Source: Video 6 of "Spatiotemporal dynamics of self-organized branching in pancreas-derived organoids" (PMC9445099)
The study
The authors embed single primary mouse pancreatic ductal adenocarcinoma (PDAC) cells in floating collagen I gels, let them grow into multicellular organoids over about 13 days, and film them live at different ages to follow cell movement, tissue shape and the surrounding matrix.

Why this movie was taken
It is part of the basic description of organoids at a late stage of culture, day 11-12. The paper's main cell source is tumours of Ptf1a-Cre/+; Kras-G12D/+ mice; the legend of this movie does not repeat the genotype and mentions no drug. It is a single panel showing one bright field slice from a confocal microscope, so there is no fluorescent marker and grey levels reflect only transmitted light. Frames are 10 min apart; the printed clock (hh:mm) runs from 00:00 to 06:40. Scale bar 50 µm.

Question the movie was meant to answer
What do individual cells in this part of the organoid do over several hours at this stage, where do they go, and does the shape or internal appearance of the tissue change?

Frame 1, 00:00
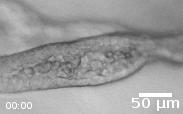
This is a branch of a PDAC organoid: a thick cord of carcinoma cells descended from one founder cell and embedded in collagen I. The outer cells grip the collagen through integrins and pull on it with actomyosin, while cadherin junctions hold neighbours together. In this organoid system, branches first invade and elongate, then thicken, and late in culture the epithelium polarises and lumens open, either by fluid intake into clear microlumens or by death of central cells, which leaves dark cavities filled with cells and debris; epithelial cells can also be eliminated toward the lumen [PMC11269295]. Day 11-12 falls around that last transition, so the movie asks whether the cells still travel, divide or leave the epithelium, and whether the interior is hollowing out.

At the start the branch is about 70 µm across, several cells thick, with a smooth, continuous edge and no protrusions resolved along it, which suggests a cohesive epithelium rather than one shedding invasive cells. A fairly even outer layer, roughly 15-25 µm deep, surrounds a disordered core of rounded bodies, curved interfaces and pale pockets running along the long axis. The core resembles the dark, cell-filled type of early lumen, but transmitted light cannot show death, polarity or whether a pale area is fluid or cytoplasm. Toward one end the body tapers into a blurred, narrower continuation, probably tissue leaving the focal plane. One frame cannot show whether any cell is moving.

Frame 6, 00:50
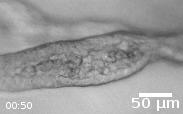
The branch holds its shape while its interior reshuffles locally. Its smooth outline moves by only a few micrometres over 50 minutes, so the outer cells appear to stay anchored to the collagen and to one another. I see no cell travelling along the branch and no protrusion leaving it.

The core is less settled. A curved interface midway along it persists almost in place, while the dark, granular bodies near the taper change their contours and shift slightly, and several rounded outlines at the opposite end become less distinct. Such jostling fits weakly attached cells or debris beside small cavities, or small shifts of cells through the focal plane.

The clearest new feature is in the outer layer near the taper, where a small pale spot becomes a round body about 10 µm across by 00:40 and persists. It could be a cell rounding up for mitosis, a vacuole or small lumen swelling, or a cell moving into focus; a division would have to show two daughters. The pale pockets have not merged or clearly enlarged.

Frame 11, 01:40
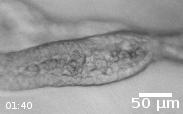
The branch stays a closed, cohesive cord of cells while the contents of its core keep rearranging over a few micrometres. The outer layer, the curved interface and the core bodies all shift about 4-5 µm toward the taper together, and the out-of-focus neighbouring branch moves the same way by 2-4 µm. This is therefore mostly the gel or stage drifting rather than cells migrating individually.

Beyond that shared shift, the core bodies change shape in place. Beside the curved interface, rounded contours become clearer by 01:30-01:40, and on its other side a pale rounded body about 15 µm across gains an outline from about 01:20. The dark clump near the taper now looks like several adjoining rounded bodies. This fits loosely attached or dying cells settling against one another, or cells turning into focus.

The pale body in the outer layer near the taper persists at nearly constant contrast and size for a full hour and shows no two daughters, which makes an ordinary mitosis less likely; a vacuole, a small lumen or a cell lying in focus remains possible. No pockets visibly merge, so there is still no sign of a lumen opening.

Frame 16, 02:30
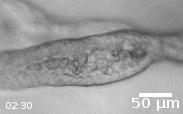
The outer cells keep the branch closed and anchored, while the core remains the active part, with changes of only a few micrometres. At the end away from the taper, what looked like one elongated dark mass resolves by 02:20-02:30 into adjoining rounded bodies, with a separate body still lying farther from the taper. A sharper edge now separates this row from the outer layer. Such rounding and loss of shared contours would suit poorly attached or dying cells inside a narrow cleft, an early lumen perhaps, although a small focus change could also sharpen them.

This row and the curved interface shift roughly 3-4 µm toward the taper, while the out-of-focus neighbouring branch moves about 2 µm the same way and the taper end about 1-2 µm. Drift therefore accounts for most of the movement, leaving only a micrometre or two that could be local deformation or settling of the contents. Beside the interface, the small rounded outlines keep rearranging. Near the taper the dark bodies merge into a denser clump, in which one round body about 12-15 µm across with a lighter centre becomes visible. No cell clearly travels along the branch or divides, and no pale pockets visibly merge.

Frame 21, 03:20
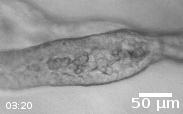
The core bodies are separating into more distinct rounded units inside a wall that hardly moves, as loosely held or dying cells might do when they lose contact with their neighbours. Away from the taper, the row gathers by 03:10 into a compact, scalloped clump about 35 µm long, while the separate body behind it fades and the gap between them widens slightly. The sharp edge linking the two also fades, so my suggestion of a continuous cleft there is now less secure; the slice may simply be cutting the row at a different depth.

Midway along the branch, the border between core and outer layer now stands as a shallow tent of two dark strokes, and the wedge of outer layer beneath it brightens steadily from about 02:50 to 03:20. An outer-layer cell may be rounding or pressing its inner end against the core, though a fluid pocket or refraction would look similar. Next to the wedge, on its taper side, a pale body about 10 µm across gains a closed outline from about 03:00 and keeps it. It could be a small cell, a bleb or a vacuole. The larger pale body above them sharpens around 02:40-02:50, then softens without giving two daughters. The outer cells stay cohesive, none visibly migrates along the branch, and no pockets clearly join into a lumen.

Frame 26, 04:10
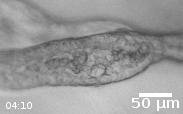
A cell of the outer layer has probably just bulged into the core, as in the early part of an extrusion toward the future lumen. Midway along the branch, the tented border between outer layer and core holds its place until 03:50, when bright patches gather beneath it. By 04:00 it has become a smooth dome over a sharply outlined pale body about 20 µm across, and by 04:10 the top of the dome has risen roughly 7 µm into the core, while the branch outline shifts far less. The wall's outer edge stays closed below it. By 04:10 short dark lines reach in along the outer layer from both sides of the body's base, perhaps neighbours starting to close beneath it. In other epithelia, a contracting actomyosin ring in the neighbours squeezes a cell out without opening the barrier [PMC8860846], and apical elimination of cells is known in these organoids after their lumens open [PMC11269295].

Mitotic rounding would also be this quick and lie in this place, but I see neither chromosomes nor two daughters; a swelling vacuole or fluid pocket is also possible. The neighbouring 10 µm body loses its closed outline by about 03:40. The pale body in the outer layer near the taper dims at 04:10, and the clump away from the taper loses its scalloped contour, so a small depth change may contribute. No lumen clearly opens.

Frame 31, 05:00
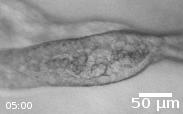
The bulging cell now appears to be cut off from the outer layer beneath it, as expected if its neighbours are closing the gap while it is extruded into the core. The pale body midway along the branch stays single and about 20 µm across for the full hour since it stood out. From about 04:20 a dark line runs under it at the level of the outer layer, fed by a forked foot on the taper side and a fainter foot on the other. The dome above stays raised into the core, and a strip of outer layer about 12 µm deep remains continuous below. No second daughter appears, which weakens a mitotic reading. I cannot see an actomyosin ring or cell death, so whether the cell is alive, and whether it is a cell rather than a vacuole or small cavity, stays open.

Next to it, the larger pale area gains a smoother, domed border against the opposite outer layer from about 04:40. Thin bright lines also flank the row of core bodies away from the taper, clearest at 05:00. They could mark the core parting from the outer cells along narrow fluid clefts, though refraction at any tilted interface would look alike. The two pale areas stay separate. The taper clump loses its rounded contours again, and the outer cells keep the wall closed, with none visibly migrating.

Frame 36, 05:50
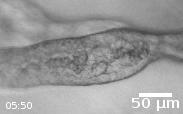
The outer layer now looks resealed beneath the pale body, which sits on the core side of it: this fits a cell largely extruded from the epithelium. The feet that reached under the body become one thin oblique line along the outer layer by 05:40-05:50, continuous from one side of the body to the other. The body has stayed single for nearly two hours, so an ordinary mitosis looks unlikely, and it keeps roughly the same size, about 20 µm across, which gives no sign of fluid swelling it. Its outline becomes more angular, then more oval and tilted, as a detached cell pressed among core contents might do. A vacuole or small cavity is still possible without a membrane or nuclear label.

The bright line flanking the outer-layer side of the core row fades, so my suggestion of fluid clefts is weaker. The taper clump gains a blunter, better-defined end, with only local jostling inside. The wall and the neighbouring branch shift together by 2-3 µm, probably passively. No cell visibly migrates along the branch, and no pockets clearly merge into a lumen.

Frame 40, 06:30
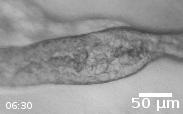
The body that bulged from the outer layer remains on the core side, then loses its distinct border. It is a crisp oval about 20 µm across at 06:00-06:10, with the thin oblique line still separating it from the outer layer. Its edge then softens, and by 06:30 only broken arcs remain. An extruded cell settling among the other core bodies, beginning to degrade, or leaving the focal plane would all fit; the line beneath it weakens at the same time, which favours a shared tilt or depth change over rupture. It has not divided.

Away from the taper, a broad arched contour becomes clearer from 06:10 and persists, perhaps the border between core and outer cells coming into the slice. Both walls of the branch shift about 2-3 µm the same way with the width almost unchanged, and the out-of-focus neighbouring branch moves with them, so the gel or stage is probably drifting; the branch is not inflating. The core row and taper clump keep their places within the branch, no cell visibly migrates along it, and no pockets clearly merge into a lumen.

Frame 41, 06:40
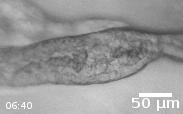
The branch ends the movie as a closed, cohesive cord held in its collagen, although one body has apparently passed from its outer layer into its core. In this last 10 minutes the side walls barely move, and the core row, the curved interface and the taper clump keep their positions.

The pale body midway along softens further to faint traces on the core side, with no daughters and no gap left in the outer layer beneath it. At the taper, a crosswise border between the swollen body and its narrower continuation becomes sharper. This could be a fold or a constriction where cells meet, but with other details blurring at the same moment, a small depth change explains it equally well.

Over 6 h 40 min, no cell visibly migrates along the branch and I can confirm no division. The clearest cell behaviour is the bulge at about 04:00, followed by closure beneath it, which reads best as extrusion of a cell toward the core. The tissue holds its shape while its epithelium can still lose a cell inward, which fits the late maturation known in these organoids and would help fill a core of the dark-lumen type. Lumen opening, if under way, is too slow or too deep to resolve here.

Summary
A PDAC organoid branch is a cord of carcinoma cells held together by cell-cell junctions and anchored to collagen through integrins. In other work on this system, branches elongate, thicken and later form lumens, partly by fluid intake and partly by death of central cells [PMC11269295]; this movie samples day 11-12, the lumen-formation phase. The outer cells keep a smooth, closed wall throughout, and branch width stays near 70 µm. The core holds rounded bodies that jostle over a few micrometres, perhaps poorly attached or dying cells, although focus changes contribute. The main event is probably the extrusion of an outer-layer cell into the core. Midway along the branch, the border between core and outer layer forms a shallow tent with a brightening pale wedge beneath it (02:50-03:20). Between 03:50 and 04:10 this becomes a dome over a pale body about 20 µm across, rising about 7 µm into the core. From 04:20 a dark line forms beneath the body, continuous by 05:40-05:50, as if neighbours close under it. The body stays single, turns oval by 06:10 and fades by 06:30-06:40. The landmarks also shift by about 10 µm toward the taper and sideways, but the out-of-focus neighbouring branch shares much of this, so drift explains a large part.

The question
One cell-scale event can be read: a body leaves the outer layer, bulges inward within about 20-30 minutes and is then separated from that layer over the next one to two hours, while the wall stays closed. This fits extrusion toward the future lumen, and the authors present the movie as an extrusion process. The movie itself does not show that the body is a cell, whether it is alive, or an actomyosin ring. Apart from this, I saw no cell clearly travel along the branch and confirmed no division or death. The shape answer is clear: the branch keeps its width and closed outline and sends out no visible protrusion. The internal appearance changes locally, most plainly around the extruding body, and no pockets clearly merge into a lumen. In one unlabelled slice, slow movements and cells passing through the focal plane would be missed.

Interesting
First, the body is extruded inward, not into the collagen. In other epithelia, neighbours squeeze a cell out with a contractile actomyosin ring [PMC8860846]; the line that closes beneath the body could be that contact, but this is a guess. Live F-actin or myosin and membrane labels in confocal stacks, with and without myosin inhibition, would test it.

Second, it is unknown whether the cell leaves alive, for example because of crowding, or already dying. Caspase-positive cells are eliminated toward the lumen in these organoids [PMC11269295]. A live caspase-3/7 reporter would show whether the signal precedes or follows the bulge; mitotic rounding could be excluded with a nuclear label.

Third, the dark, granular clumps stay in two core regions and resemble the dark lumens described in this system, where central cells die largely in place. Earlier extrusions might also feed them. Their persistence here is clear; their death and origin are guesses. Tracking labelled outer cells alongside a death dye would separate the two sources.

